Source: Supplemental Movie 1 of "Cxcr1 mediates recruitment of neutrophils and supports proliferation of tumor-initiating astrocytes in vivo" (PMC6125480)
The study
The authors express human Kras, either oncogenic (G12V) or wild-type, in astrocytes of living zebrafish larvae as a model of glioblastoma initiation, and examine how neutrophils and chemokine receptor signalling relate to these cells.

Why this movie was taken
It is the wild-type Kras control, paired with a second movie of Kras G12V. A Tg(mpx:mCherry) larva carries an injected gfap:GFP-Kras WT plasmid, so expression is mosaic. Green: GFP-tagged wild-type Kras in gfap-expressing astrocytes; weak green may include background autofluorescence. Magenta: mCherry in neutrophils. Single panel showing the hindbrain and surrounding tissue of an anaesthetised larva mounted in agarose, by spinning disc confocal (20x); probably a maximum intensity projection of a z-stack. Imaging starts at 3 days post-fertilization and is described as 9 hours; the printed clock, read as hours:minutes, runs 00:00 to 09:48 over 21 frames, so about 29 min apart. Scale bar 50 µm.

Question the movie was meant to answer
How many neutrophils appear in the hindbrain region during the recording, where are they, and how do they move relative to the green cells?

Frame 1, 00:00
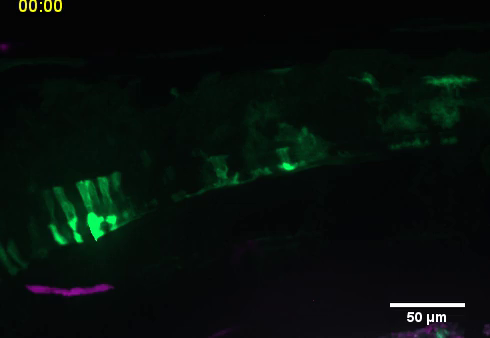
In this larval hindbrain, scattered gfap-expressing astroglia carry extra wild-type human Kras while neutrophils remain free to travel through the surrounding tissue. At this age, gfap-positive cells are largely radial glia; in the 3 dpf hindbrain their cell bodies face dorsally and their processes run ventrally (PMC8706707). Kras is a membrane-anchored switch that normally signals growth only when upstream receptors load it with GTP, whereas G12V stays active. Neutrophils crawl by actin-driven protrusion, follow chemokines and are normally sparse in healthy brain. This control asks whether extra normal Kras and the injection background alone draw them in.

At the start, GFP-Kras marks a mosaic: a cluster of parallel columnar cells about 45 µm long, with their brightest ends along the probable ventral margin of the neural tissue, and smaller groups further along it. Their orderly radial form gives no sign of overgrowth, though one very bright patch is too saturated to resolve into cells.

One clear mpx:mCherry profile lies roughly 30 µm outside that margin, touching no labelled glia. At nearly 60 µm it is long for a single neutrophil, so it may be one cell squeezed along a vessel or tissue plane, or two lying end to end. A second, small mCherry spot is cut off by the field edge just outside the dorsal neural surface, too incomplete to count, and the signal at the ventral edge is mixed with probable autofluorescence. No neutrophil is evident among the labelled glia.

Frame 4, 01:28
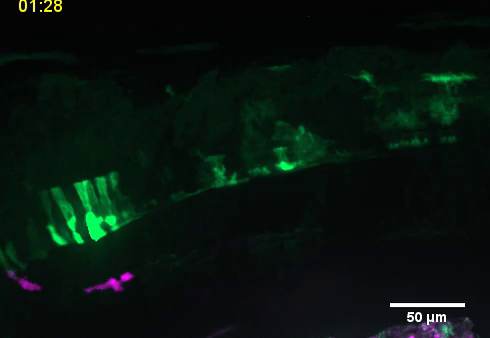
Two neutrophils are now patrolling locally beneath the neural tissue without entering the labelled glia. The single profile of the start was probably both of them end to end, since its area nearly matches that of the two cells added together, although a second cell could have arrived unseen. By 00:29 they are separate; they draw closer by 00:58 and part again by 01:28, with individual shifts of about 4–10 µm while the glia stay in place, so drift does not explain it. With 29 min between frames, longer excursions, or an exchange of cells, could be missed. The small mCherry spot at the dorsal field edge is gone by 00:29, so if it was a neutrophil it has left the view.

The neutrophil nearer the main glial cluster becomes lobed and branched, as expected of a cell testing its path with actin-driven protrusions, yet stays some 25–30 µm from the glia. The other reaches the base of faint glia at the field edge at 00:29 and again at 01:28, but overlap in a probable projection does not prove contact. Both keep to a similar track, probably a vessel or tissue plane. The GFP-Kras WT glia retain their columnar form, with no visible growth or division.

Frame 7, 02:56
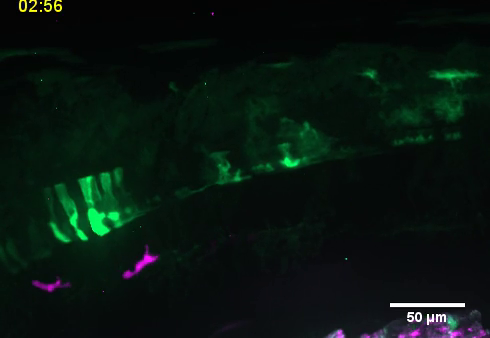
Both neutrophils now make net progress in the same direction beneath the neural tissue, still as surveying cells rather than cells homing onto the GFP-Kras WT glia. After allowing for a slight whole-tissue shift, the one nearer the main cluster moves about 20 µm and the other about 15 µm. The nearer cell advances by 01:57, stalls or slips back slightly by 02:27, then advances again. This net pace is far below the several µm per minute known for crawling neutrophils, so they probably pause and probe, though quick excursions could fall between frames.

The nearer cell extends a thin protrusion toward the neural margin at 02:56, but its tip remains roughly 20 µm short. Protrusions on both cells change number and direction between frames, as expected of actin-driven exploration without a stable attractant-facing front. The other neutrophil has left the faint glia it overlapped at 01:28, arguing against lasting attachment. The labelled glia keep their form.

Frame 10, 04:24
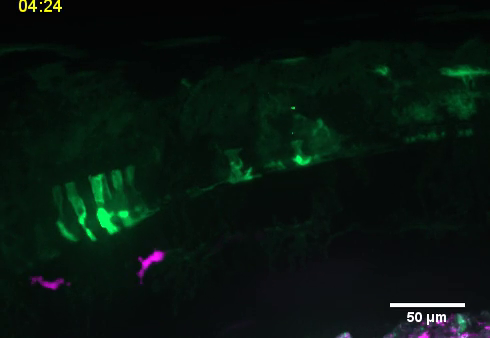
Both neutrophils have stopped advancing and are now probing almost in place, so the shared progress seen up to 02:56 was probably a passing bout of patrol rather than sustained chemotaxis. After allowing for a tissue shift of about 6 µm, the one nearer the main cluster makes almost no net progress. The other holds position until 03:55, then slips back roughly 6–8 µm relative to the glia by 04:24; most of that is tissue moving past it, so it may simply have stayed put.

The nearer cell retracts its extension toward the neural margin by 03:25 and sends a thin process along its track instead. That process is also gone by 03:55, and by 04:24 a thin tail trails behind a blunt body. Such turnover probably reflects local actin assembly and collapse; a steady chemokine gradient would be expected to stabilise one front, though a weak cue or tissue confinement cannot be excluded.

Still only two neutrophils are clear, and the nearer keeps just over 20 µm from the GFP-Kras WT glia, which keep their columnar form.

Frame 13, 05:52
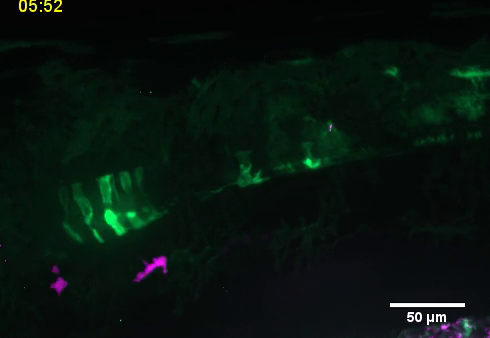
Both neutrophils remain in place and keep reshaping, which strengthens the reading of local surveillance. Once the tissue's shift of roughly 5 µm is allowed for, the one nearer the main cluster ends only about 5 µm back, and the other makes almost no net progress.

The nearer cell sends out several protrusions by 04:54, one reaching toward the neural margin but stopping about 15–20 µm short. By 05:23 that protrusion is gone, yet one prong of a now forked rear points toward the columnar glia and comes about as close; by 05:52 this prong has shrunk to a spur, the cell lies more than 20 µm away and its opposite end is hooked. The other cell contracts to a compact body with a small lobe on its neural side, probably joined by a process too thin to detect. Actin-driven fronts are probably competing without one becoming dominant, so these brief extensions do not amount to recruitment.

An mCherry speck over the more distant glia appears only at 05:52 and is too small to count as a neutrophil. The GFP-Kras WT glia keep their form; slight dimming of some is probably a focus change or bleaching.

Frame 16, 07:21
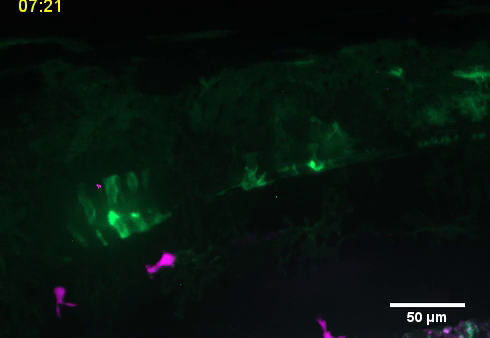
A third neutrophil probably enters the region, while the two resident cells keep probing without homing onto the GFP-Kras WT glia. The newcomer first shows at the field edge by 06:51 and sends up a process by 07:21. It remains about 100 µm from the nearest clearly labelled glia and is cut off by the edge, so its route is unknown.

The neutrophil nearer the main cluster looks split at 06:22 but is whole at 06:51, so a thin bridge probably joined the parts. Its long process first points away from the neural tissue, then by 07:21 lies along the track, while its body stays roughly 20 µm from the glia. The other neutrophil also redirects its processes, ending less than 10 µm farther from the neural tissue. Such reorientation favours exploration over a stable chemotactic front.

The 05:52 mCherry speck vanished by 06:22; a similar isolated speck among the main glia is not evidence of entry. Those glia dim while distant ones stay distinct, suggesting focus drift rather than lost expression.

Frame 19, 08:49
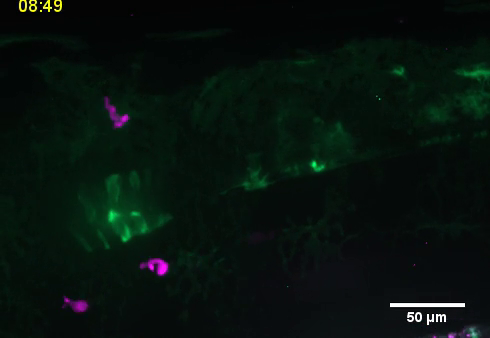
A neutrophil now moves over the dorsal hindbrain faster than the residents, while the two ventral residents keep probing near their earlier positions. It appears at the dorsal tissue edge by 08:19 and shifts about 50 µm by 08:49, at least 1.7 µm/min, reaching about 30 µm above the columnar glia. Its move is toward them, but one step cannot separate homing from patrol, and overlap in a probable projection does not prove brain entry. A faint mCherry streak outside the dorsal surface at 07:50 lies about 260 µm away along the body; to be the same cell it would have had to cover nearly 9 µm/min, about twice the mean speed measured for neutrophils on the uninjured larval heart (4.1 µm/min, PMC7604347), so it was more likely another cell.

The ventral newcomer is absent at 07:50, stretched between two rounded ends at 08:19, then absent again: probably one neutrophil crossing the edge, though an exchange is possible. Four neutrophils are thus visible at 08:19, three at 08:49.

The resident nearer the glia moves about 10 µm one way and 15 µm back, then curls into a ring, probably around a folded process, still roughly 20 µm away; the other shifts about 10 µm. The speck among the glia has gone. As their glare fades, some glia show brighter outlines, fitting membrane-anchored GFP-Kras.

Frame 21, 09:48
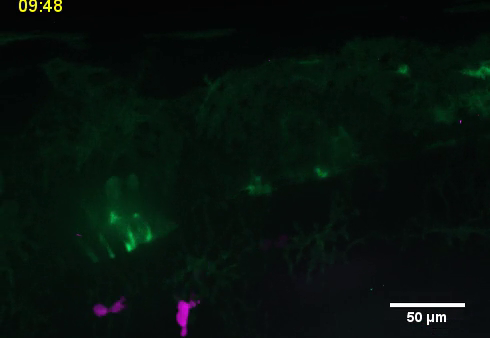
The neutrophils keep roaming rather than gathering at the GFP-Kras WT glia, and the dorsal cell's earlier approach now looks like patrol. By 09:18 it has turned back, shifting about 50 µm against its previous direction along the hindbrain, to roughly 60 µm from the columnar cluster. It is gone by 09:48, having left either the field or the imaged depth.

The brighter resident also leaves its long-held position. It unfolds into a branched form and moves about 30 µm along the track by 09:18, over a faint branched cell in the ventral tissue that it had been lying beside, then moves nearly 30 µm ventrally, ending some 45–50 µm from the glia. At about 1 µm/min these are its fastest net moves. The dimmer resident stretches out, then advances about 15 µm beyond the tissue shift, becoming the nearer cell at roughly 30 µm. These opposite changes fit independent actin-driven searching better than a shared chemokine pull, though a weak cue cannot be excluded.

Two neutrophils remain clear at the end, and none has shown lasting contact with labelled glia. The glia show no visible overgrowth or division; their fading upper ends fit a focus shift.

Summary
Neutrophils survey larval tissue by actin-driven crawling and commit to a direction when a chemokine gradient stabilises one front. Here, gfap-expressing glia, probably radial glia, carry extra wild-type Kras, which should still depend on upstream receptors for activation. Two neutrophils, probably end to end at 00:00 and separate by 00:29, patrolled tissue beneath the neural wall. They shuttled locally, made net progress together from 01:28 to 02:56, then mostly probed in place until about 08:49, growing and withdrawing protrusions without keeping a stable front toward the glia. A third neutrophil appeared at the ventral field edge by 06:51 and came and went. A fourth crossed the dorsal hindbrain, shifting about 50 µm per interval from 08:19 to 09:18, first toward the columnar glia, then back. By 09:48 it was gone, and one resident had moved ventrally while the other advanced. The glia showed no visible overgrowth or division; their dimming from about 03:00 onward, while other ventral structures stayed sharp, fits a focus shift, though bleaching or lower expression remains possible.

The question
The movie answers partly. Usually two neutrophils were clear, both ventral to the hindbrain rather than among labelled glia (02:56, 05:52). Four were visible at 08:19, three at 08:49 and two at 09:48; brief mCherry signals at the dorsal field edge (00:00) and outside the dorsal surface (07:50) may be further cells, and exchanges between frames prevent an exact total. The residents mostly stayed about 15–50 µm from the main glia, protrusion tips included, and moved without sustained approach. Only the dorsal cell overlapped the hindbrain, passing within about 30 µm of the columnar glia at 08:49 before turning back by 09:18. Early on, one resident reached the base of faint glia at the field edge (00:29, 01:28) and left again; no lasting contact appeared. A probable projection cannot prove brain entry, and 29-minute gaps could hide brief contacts. The companion G12V larva showed more neutrophils (about five in a typical frame, range one to seven, against two here), some over the hindbrain, but one larva of each, framed and labelled differently, cannot establish Kras dependence.

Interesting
1. The ventral residents shifted a median of only about 5 µm per interval, while the dorsal neutrophil made two steps of 50 µm (at least 1.7 µm/min). Tissue confinement or different activation states could explain this. The contrast is suggestive, not firm: the brighter resident reached about 1 µm/min once it left its place after 08:49, the dorsal cell gave only two steps, and 29-minute sampling hides paths. Imaging every 30–60 seconds with a vessel reporter and an actin or PI3K sensor would test it.

2. The residents stayed beneath the neural margin for nearly ten hours, the brighter one beside a faint branched cell for much of that time. A vessel, a tissue plane, a barrier at the brain surface or contact with that cell could hold them there. The persistence is fairly clear, barring exchange; the cause is a guess. Vessel and basement-membrane markers in full z-stacks, with photoconverted neutrophils, could separate these.

3. Faint branched cells in the ventral tissue became clearer mainly between 00:00 and 04:24 and stayed visible to the end. Very similar cells lie at the same level in the G12V larva from its first frame, so they are probably autofluorescent pigment cells brought into focus, not a response to Kras, though other cells expressing the plasmid are possible. The branching is visible; identity is uncertain and real growth unlikely. Uninjected siblings, spectral imaging and pigment-cell markers would test this.

